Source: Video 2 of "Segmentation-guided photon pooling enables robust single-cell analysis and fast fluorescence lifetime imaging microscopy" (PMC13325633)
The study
The authors test a way of analysing label-free fluorescence lifetime imaging (FLIM) in which all photons from one segmented cell or region are pooled before the decay is fitted, and compare it with pixel-by-pixel fitting.

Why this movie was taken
It applies the method to living, moving cells. Primary human neutrophils from a healthy donor, on Cell-Tak-coated glass, are imaged by two-photon excitation at 750 nm for NAD(P)H autofluorescence; no dye is added. Top row: control. Bottom row: +100 nM PMA, a chemical activator. Columns: raw intensity; intensity denoised by a neural network (used for cell masks and display); mean NAD(P)H lifetime, one value per cell, coloured from blue (400 ps) to orange-red (1500 ps) over the denoised image. About 1 s per frame; the printed clock runs 0 to 119 s in both rows. It is unclear whether both rows show the same field. Printed scale bar 50 µm; the methods give a 150 µm field, which does not seem to match the bar.

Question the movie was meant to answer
Does NAD(P)H mean lifetime in single neutrophils change over time, with and without PMA, and how do the cells' shape and movement compare?

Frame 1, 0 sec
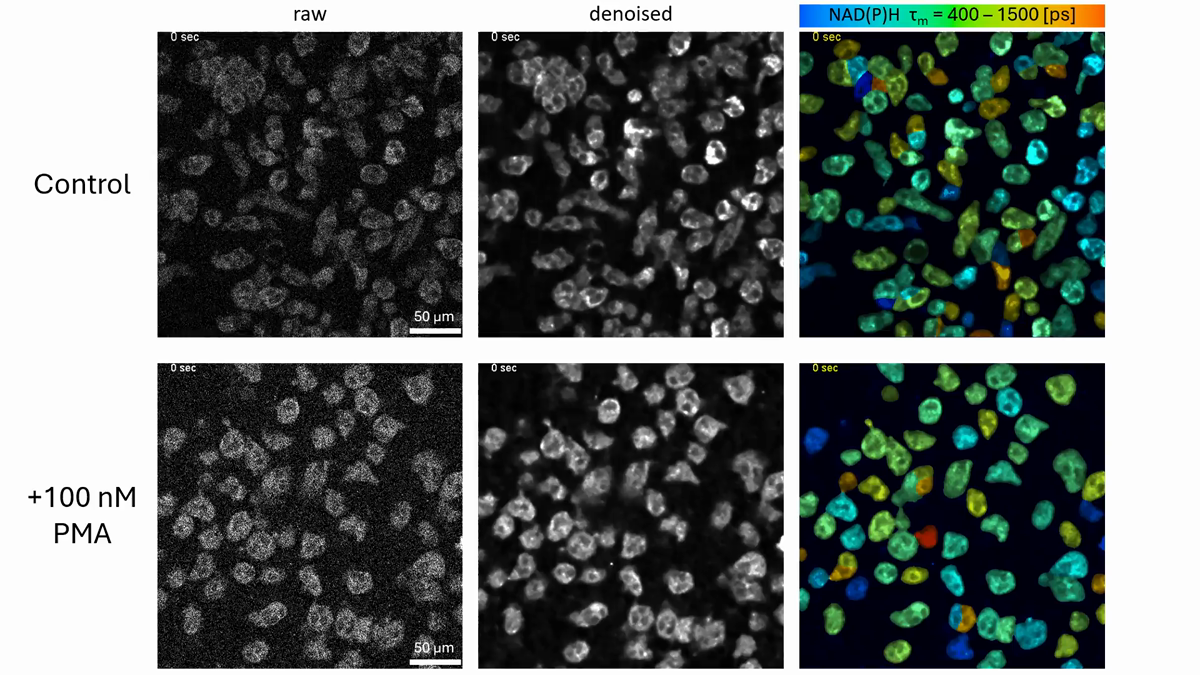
These are primary human neutrophils, short-lived blood phagocytes that crawl by pushing actin-rich fronts forward and contracting their rear with myosin. They live largely on glycolysis and have few mitochondria, so their NADH and NADPH signal comes mostly from the cytosol. The dark patches inside many cells are probably nuclear lobes, which exclude it. Free NAD(P)H decays quickly and enzyme-bound NAD(P)H slowly, so mean lifetime reports the balance between them, but cannot separate NADH from NADPH. PMA activates protein kinase C directly, bypassing surface receptors. In other work this assembles NADPH oxidase, which spends NADPH to make superoxide while the pentose phosphate pathway replenishes it. The movie asks whether that shifts lifetime and changes movement.

At the start, many control cells are elongated or tapered, as expected of polarised, crawling neutrophils, among rounder ones. The PMA cells are mostly round or broadly angular and more separated, though a few keep a pointed end or thin tail. Time since PMA addition is not given, so they may already be responding. Most cells in both rows have intermediate lifetimes, with scattered extremes. Some neighbouring or divided masks differ sharply, so few photons and imperfect segmentation could explain part of that spread.

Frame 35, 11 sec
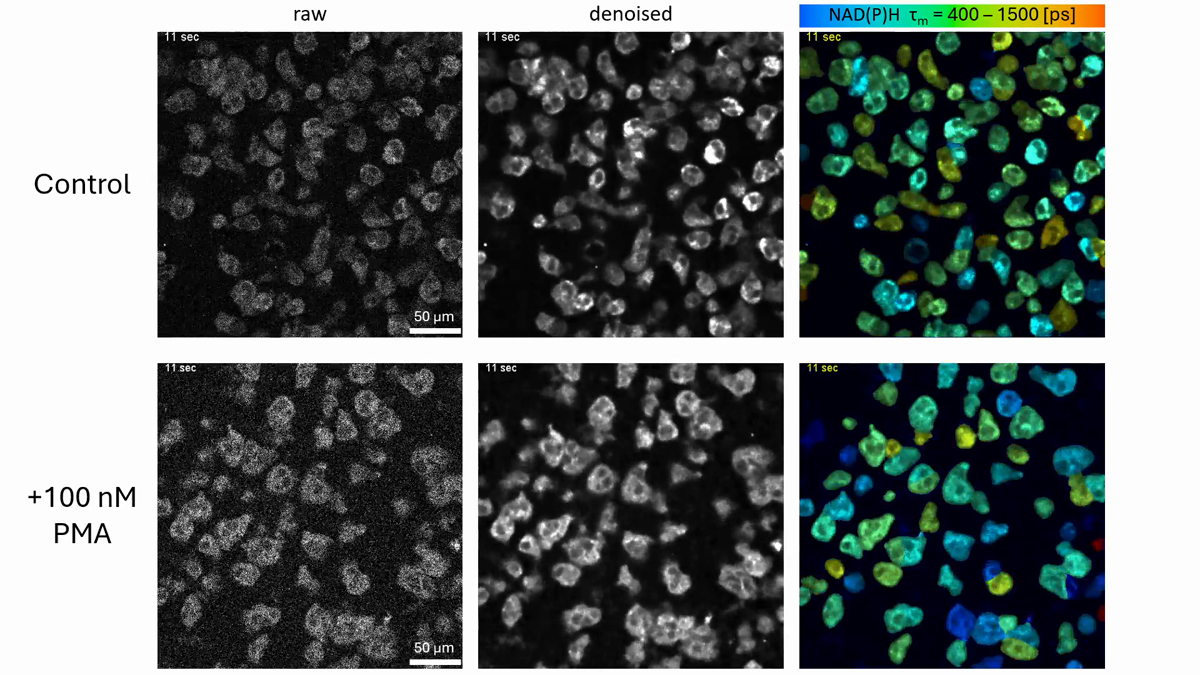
Neutrophils in both rows are remodelling their bodies within seconds, most likely by actin protrusion at one side and myosin-driven retraction at another. Control cells bend, shorten and shift past each other, while a dim, ring-like neighbour stays in place and so argues against whole-field drift. That cell may be damaged and emptied of cytosolic NAD(P)H. PMA has not frozen its cells: one near the middle goes from oval to tapered by about 5 s and stays tapered, and another keeps its thin projection. Others begin to spread. A round cell near the top nearly doubles its footprint by 11 s, from about 110 to 200 µm² if the field is 150 µm wide. In other work, neutrophils flatten within 10–60 s of PMA (PMC10418979).

Lifetime in single cells jumps within 1–2 s, too erratically to be metabolic switching; low photon counts and shifting masks are likelier. The populations nevertheless separate. PMA cells start level with controls, near 900 ps, and their median falls to roughly 800 ps by 11 s as long-lifetime cells become rare, while controls stay flat. This could be the start of a rise in the free NAD(P)H fraction.

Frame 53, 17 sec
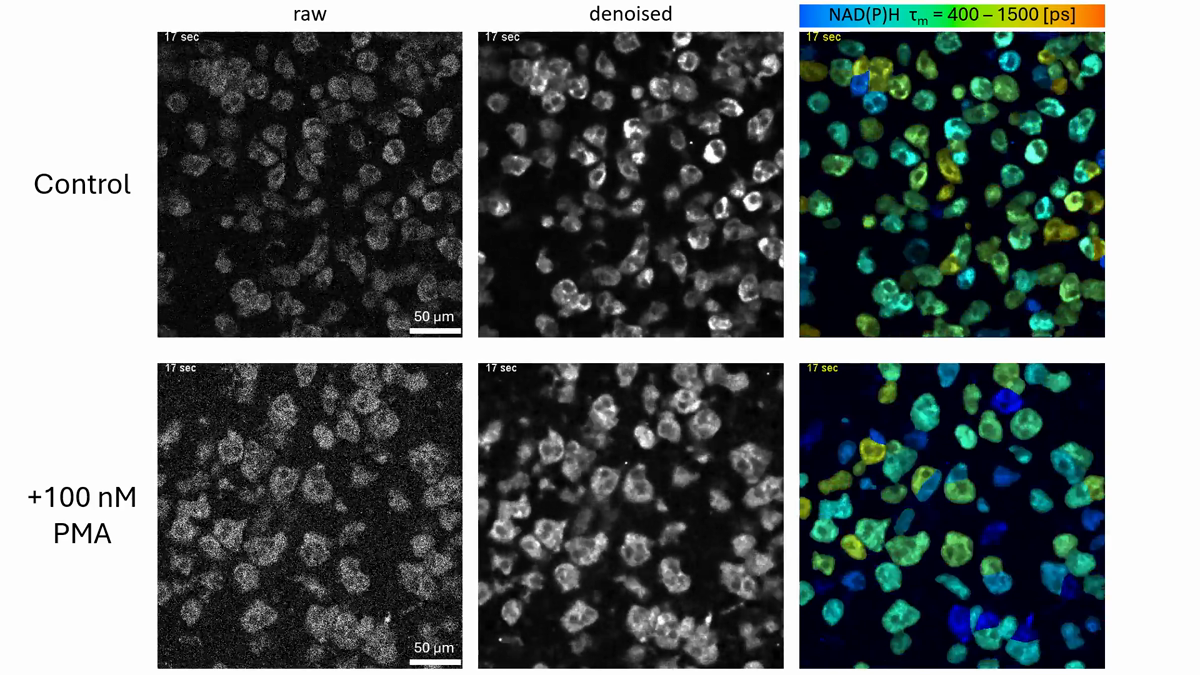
The PMA-treated neutrophils are spreading while some keep a polarised outline, so the activator has not simply locked their cytoskeleton. Isolated PMA cells now cover about 150 µm², roughly half as much again as at the start, while control footprints do not grow. The central tapered cell keeps its blunt, pointed tip throughout; at 17 s its mask splits the tip from the body, which makes it look rounder in the lifetime map than it is. The neighbour's thin projection shortens to a stub, by contraction or loss of a local actin protrusion. Dim, elongated profiles appear below them at 13–15 s, probably cell parts crossing the focal plane. In controls, the long, thin central cell fades and breaks into dim patches, most likely by leaving focus, and fewer cells are elongated than at the start, while the ring-like cell stays put.

The PMA population goes on shortening in lifetime, to a median near 770 ps at 15–17 s, while controls hold near 900 ps. Most cells followed since the start have fallen, so this is a change within cells, although each one still flickers. Mask splitting explains isolated extremes, such as the central cell's caps and wedges.

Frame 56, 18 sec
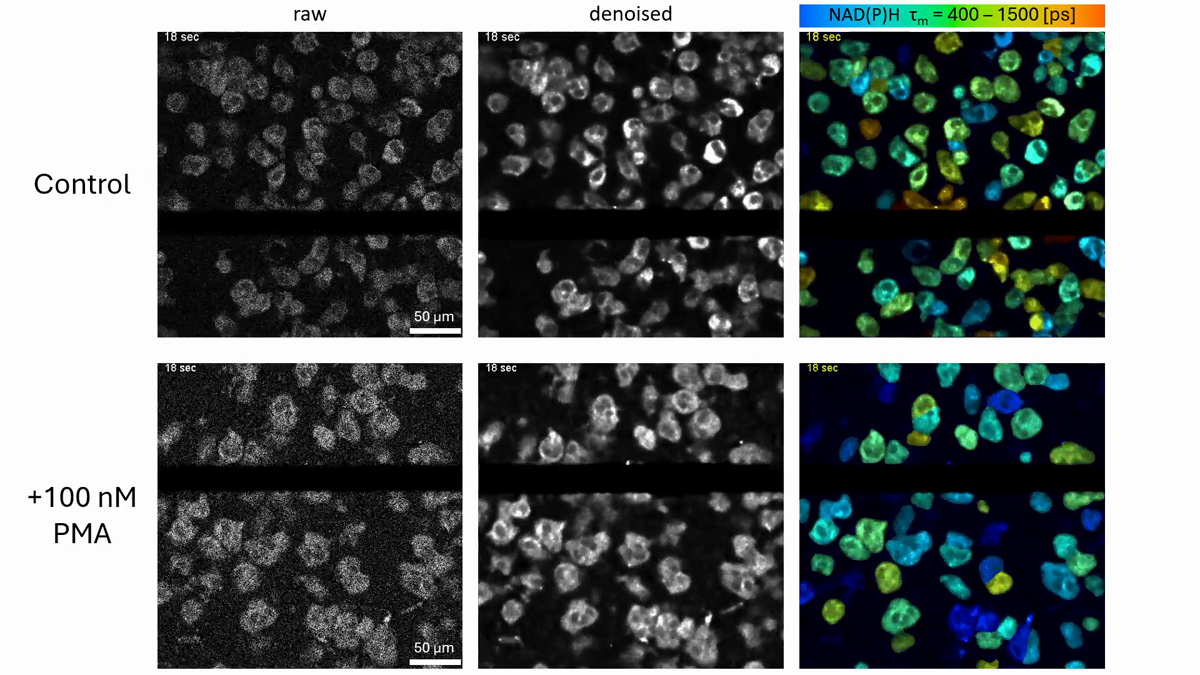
The neutrophils show no new behaviour in this second. A band of signal vanishes from each row at a different height, cutting straight across cells and background together, which marks missing scan data rather than cell loss or NAD(P)H depletion. Beyond the gap, cells in both rows largely keep their positions and outlines, and the control ring-like cell stays in place. The central PMA cell with the pointed tip is hidden or cut, so its shape cannot be followed here.

Lifetimes reshuffle even in cells away from the gap. Two large PMA cells below it shift shorter with little change in outline, while an oval cell above is split into longer- and shorter-lived parts. Several control cells read longer, and a long-lifetime patch is assigned inside the empty band. That makes altered masks or poor fits likelier than a metabolic switch for these one-second changes. The round PMA cell near the top remains short-lived, strengthening the case that its difference is real, though not that PMA caused it.

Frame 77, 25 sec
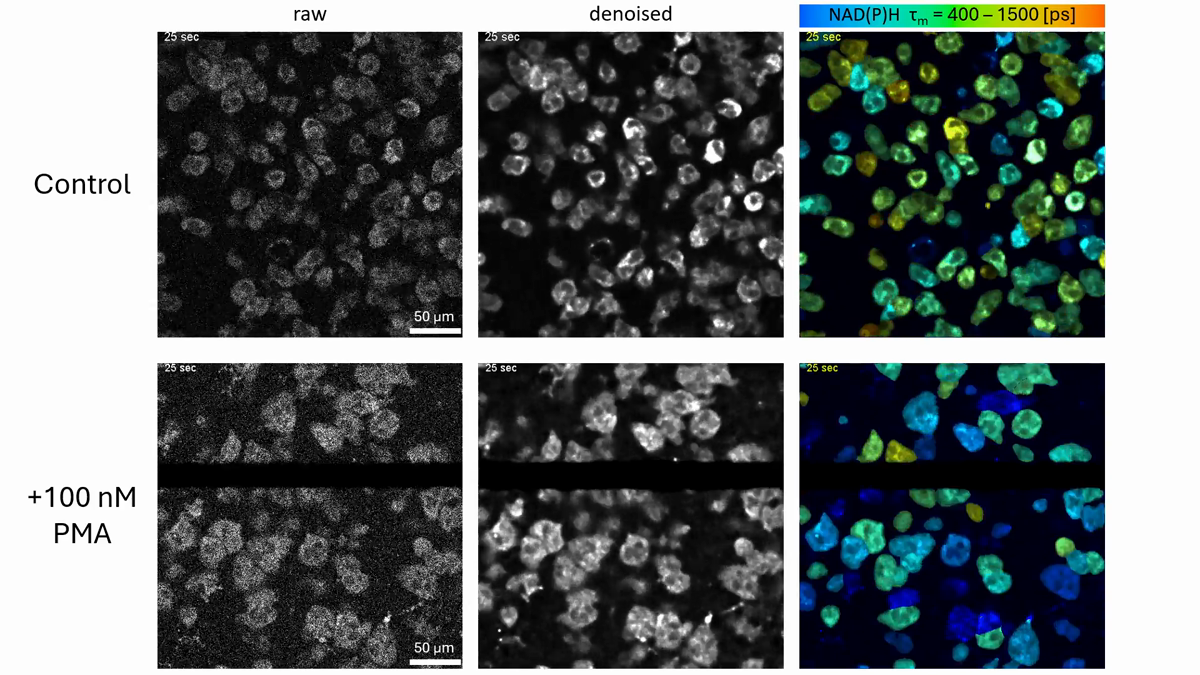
PMA-treated neutrophils go on spreading and reshaping, and not simply toward roundness. The large cell near the top reaches about 250 µm² by 25 s, more than twice its starting footprint, as expected if protein kinase C drives adhesion and actin spreading, though a shift in focus could add to it. Just above the missing scan strip, a cell with a pointed tip narrows into a taper over about 7 s, while an oval neighbour becomes broader and more angular from about 21 s. A beaded thread in the lower field, faint earlier, becomes distinct, and a branched fragment brightens at the upper edge. They could be retraction fibres, membrane tethers or debris; this signal cannot identify them. In controls, the missing strip is back by 19 s and the ring-like cell is still in place.

Individual lifetimes still flicker, but the PMA population falls from about 770 ps to about 600 ps by 23–25 s, while controls stay near 900 ps. Bright PMA cells fall as well as dim ones. A larger free NAD(P)H fraction would explain this. The tapered cell and its neighbour stay longer-lived after 18 s, although the strip clips them.

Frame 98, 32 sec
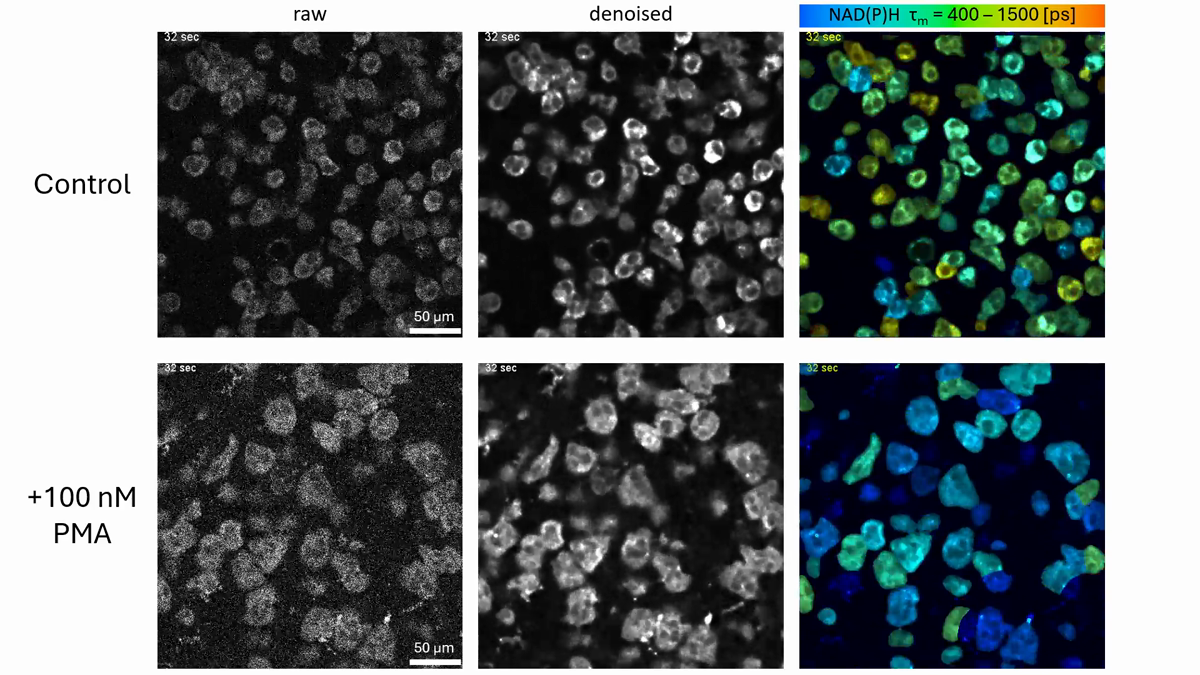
The PMA-treated neutrophils still polarise and retract, so direct protein kinase C activation has not abolished front-rear asymmetry. With the strip back by 26 s, the tapered cell is a long, thin spindle through 32 s. Beside it, a larger central cell trails a broad tail until about 30 s, then draws it in by 32 s to become a compact wedge. Actomyosin contraction with release from the coated glass is a likely cause, though the tail could have lifted out of focus. The round upper cell no longer spreads. Control cells rearrange at least as much, shifting and bending past each other, while the ring-like cell stays put.

Short lifetimes now dominate among PMA cells. Their median drops from about 600 ps to about 500 ps, after starting level with controls, which remain near 900 ps. The fall is therefore a response developing in this field rather than a fixed difference between samples. Bright cells share it, and the background, although it has brightened in both rows, has not shifted the controls. The exceptions noted at 25 s were probably exaggerated by clipping: both cells read shorter at 26 s, and they vary thereafter.

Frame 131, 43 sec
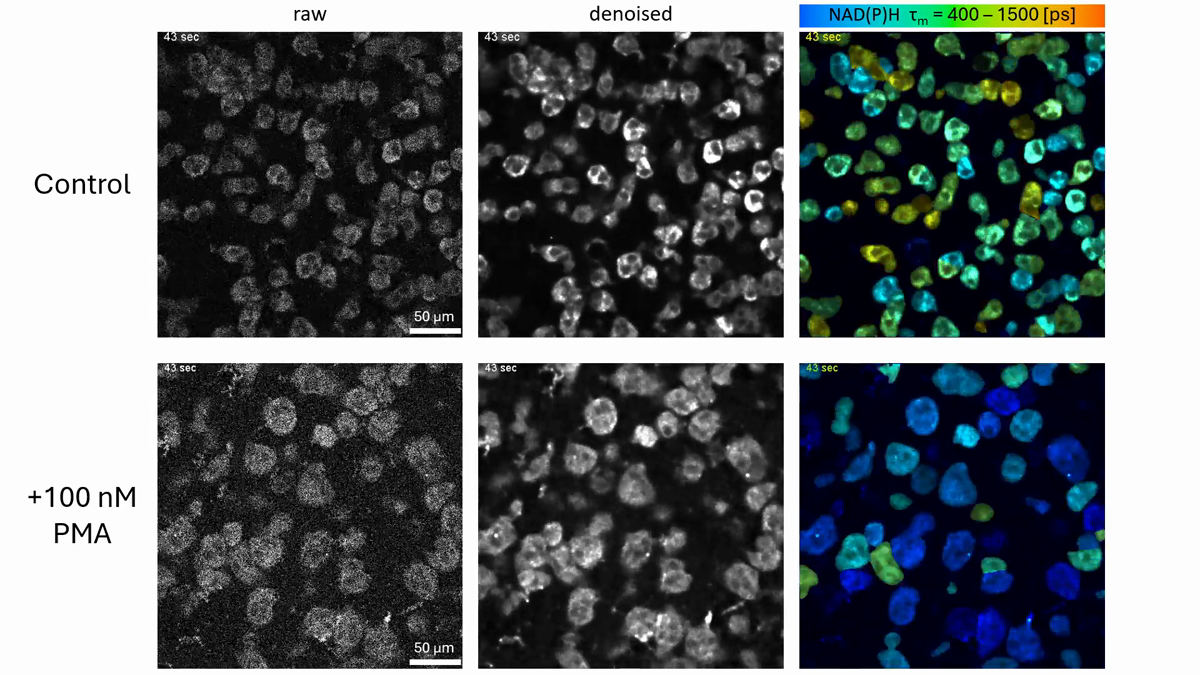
Some PMA-treated neutrophils draw in their elongated shapes, probably as cortical contraction overtakes protrusion. The spindle cell thins and shortens after 33 s, and by 43 s it is a small body with a narrow stalk. The oval cell in the upper group becomes a small, rounder profile, and the large central wedge softens into a pear shape. Sinking out of focus could explain part of the spindle's shrinkage. In controls, a cell beside the ring-like one grows from a faint spot at 37 s to a curved, elongated body at 43 s, by crawling or rising into focus.

The PMA population completes its fall in lifetime: the median goes from about 500 ps to the bottom of the 400 ps display scale by 41–43 s, while controls stay near 900 ps. Dim PMA profiles read shortest, and the weak control ring flips between very short and intermediate values, so a short-lived background may bias dim objects. It cannot explain the whole fall, because the brightest third of PMA cells now reads about 460 ps, roughly half its starting value. The spindle's repeated reversals are not metabolic switching.

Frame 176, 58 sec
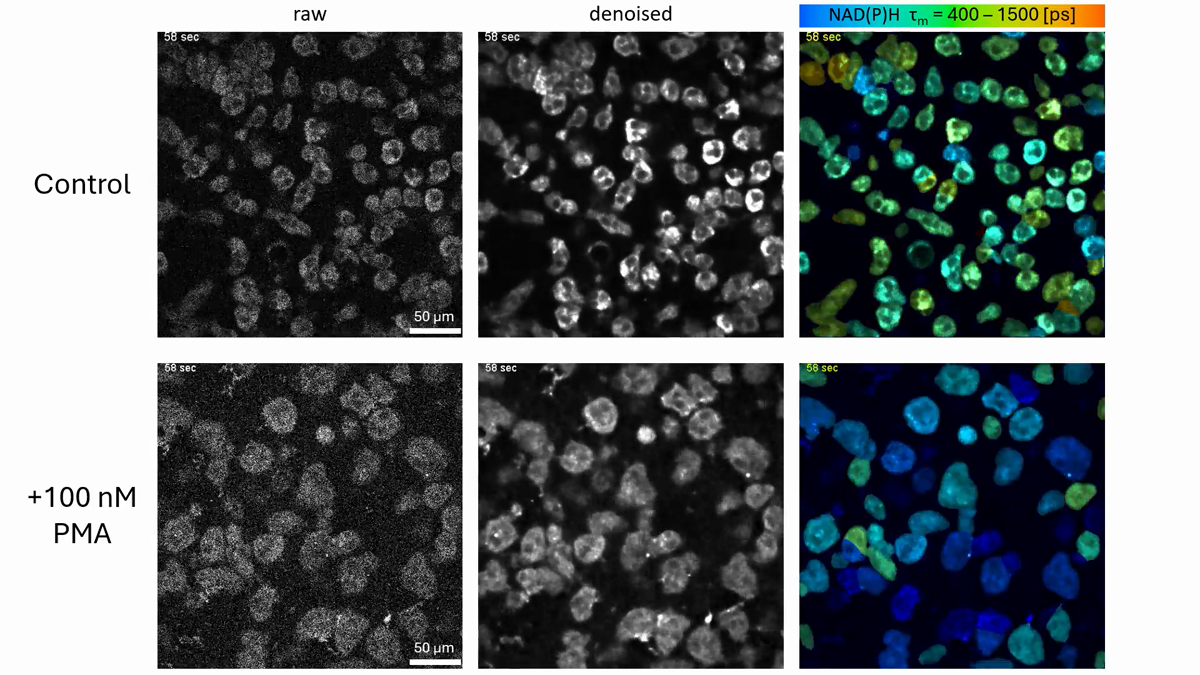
Neutrophils in both rows are still polarised and steering, probably by moving actin protrusion to a new side while myosin pulls the rear along. In controls, the curved cell beside the ring-like one turns clearly. Its leading part bends by 48 s, and the rest draws in by about 53 s, leaving a compact bean shape almost at right angles to its earlier axis, while the ring stays put.

The large pear-shaped PMA cell gains a narrow extension at 50–54 s that nearly bridges to the cells below by 55 s, either a trailing tail or a neighbour overlapping it. In the upper group, one cell becomes four-cornered with concave sides, consistent with contraction between adhesion points.

PMA lifetimes have levelled off close to the bottom of the display scale, including in bright, round cells, so any further shortening would not show. Some dim, elongated control cells read long, so dimness alone does not explain the difference. PMA cells also lose about a tenth of their brightness over this interval, while controls do not. NAD(P)H oxidation could do this, but so could thinning by spreading, defocus or bleaching. No further sustained lifetime shift accompanies these shape changes.

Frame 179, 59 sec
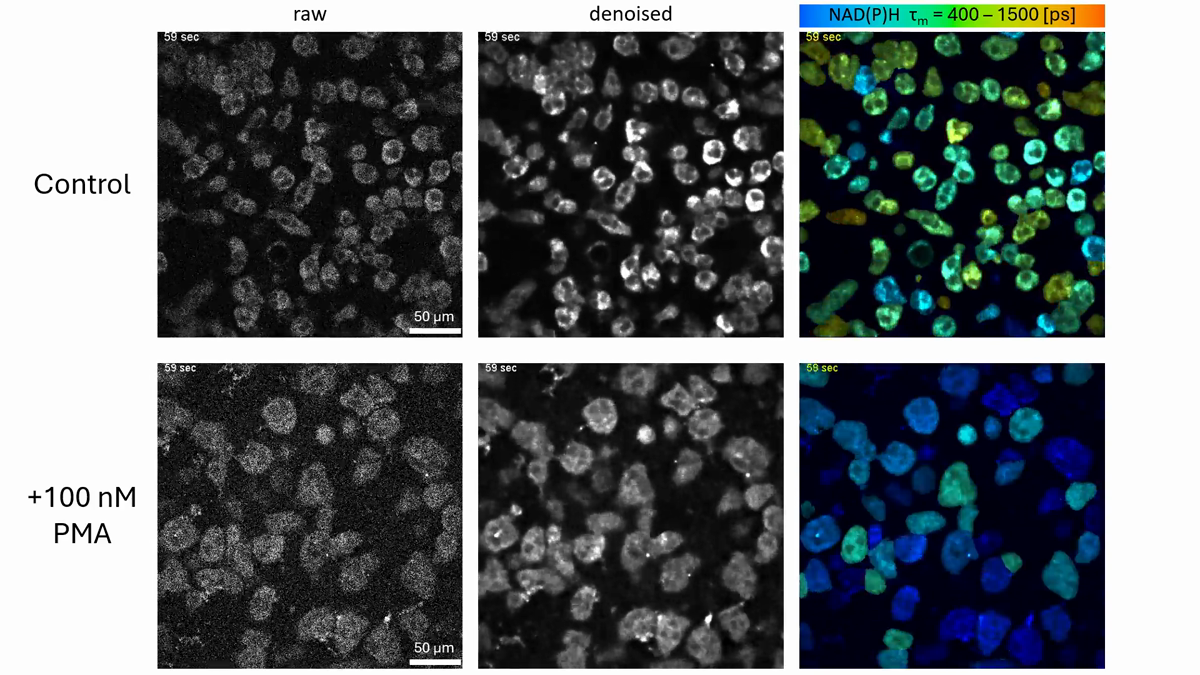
The neutrophils are caught one second later, too short for much crawling, and most bodies in both rows keep their positions and outlines. Among PMA cells, the pear-shaped cell keeps its narrow extension, and the four-cornered cell stays angular. One round cell near the centre remains joined to its neighbour by a thin thread that has been faintly visible for about three seconds; at 59 s the mask includes its base, so the cell looks pointed in the lifetime map. It is probably a membrane tether or thin protrusion.

The lifetimes change much more than the cells do. The four-cornered PMA cell drops to very short values as its mask merges with its neighbour's, while a lower cell that had been split into long- and short-lived parts becomes one intermediate cell. Two lower control cells shorten together, though their bodies barely move. Such jumps are probably fitting noise or altered masks rather than NAD(P)H rebinding to enzymes. The dim, elongated lower control cell also falls to intermediate, so it was weak evidence at 58 s, but the overall difference between rows persists.

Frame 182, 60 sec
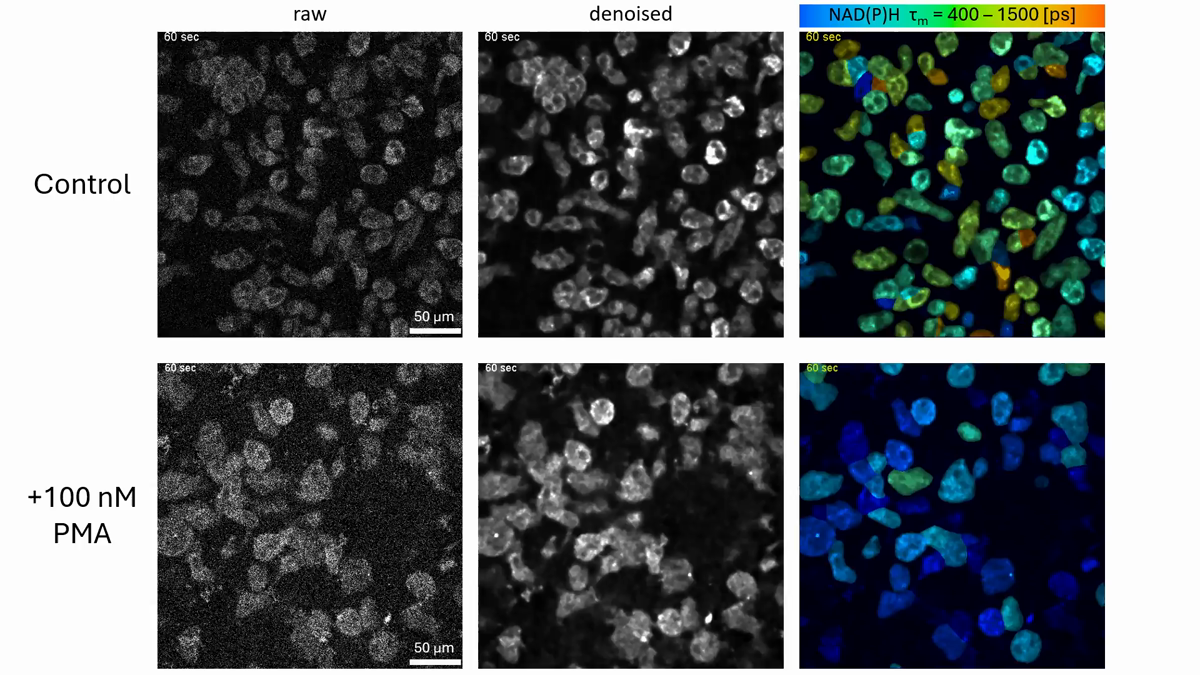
The PMA-treated neutrophils have rearranged far more than crawling allows in one second, so unrecorded time separates 59 and 60 s in their row despite the continuous clock. Healthy human neutrophils averaged about 21 µm per minute in microfluidic tests (PMC6177179), under half a micrometre per second, yet most PMA cells here have new positions and outlines. The same bright fleck and a spotted cell at the left edge stay almost in place, so this is the same field later, probably by more than a minute. The cells now lie in touching groups beside a largely cell-free area, through migration, adhesion or detachment; the rearrangement itself was not recorded. A broad cell occupies the pear-shaped cell's place, but most identities cannot be carried across.

The control row does not move on in time. It returns to the arrangement at 0 s, cell for cell and lifetime for lifetime, so its apparent gain in elongated, tapered bodies is a restart of the same recording rather than polarisation.

PMA lifetimes remain near the bottom of the scale, so the shortened state survives the gap. The matching control values add no new evidence.

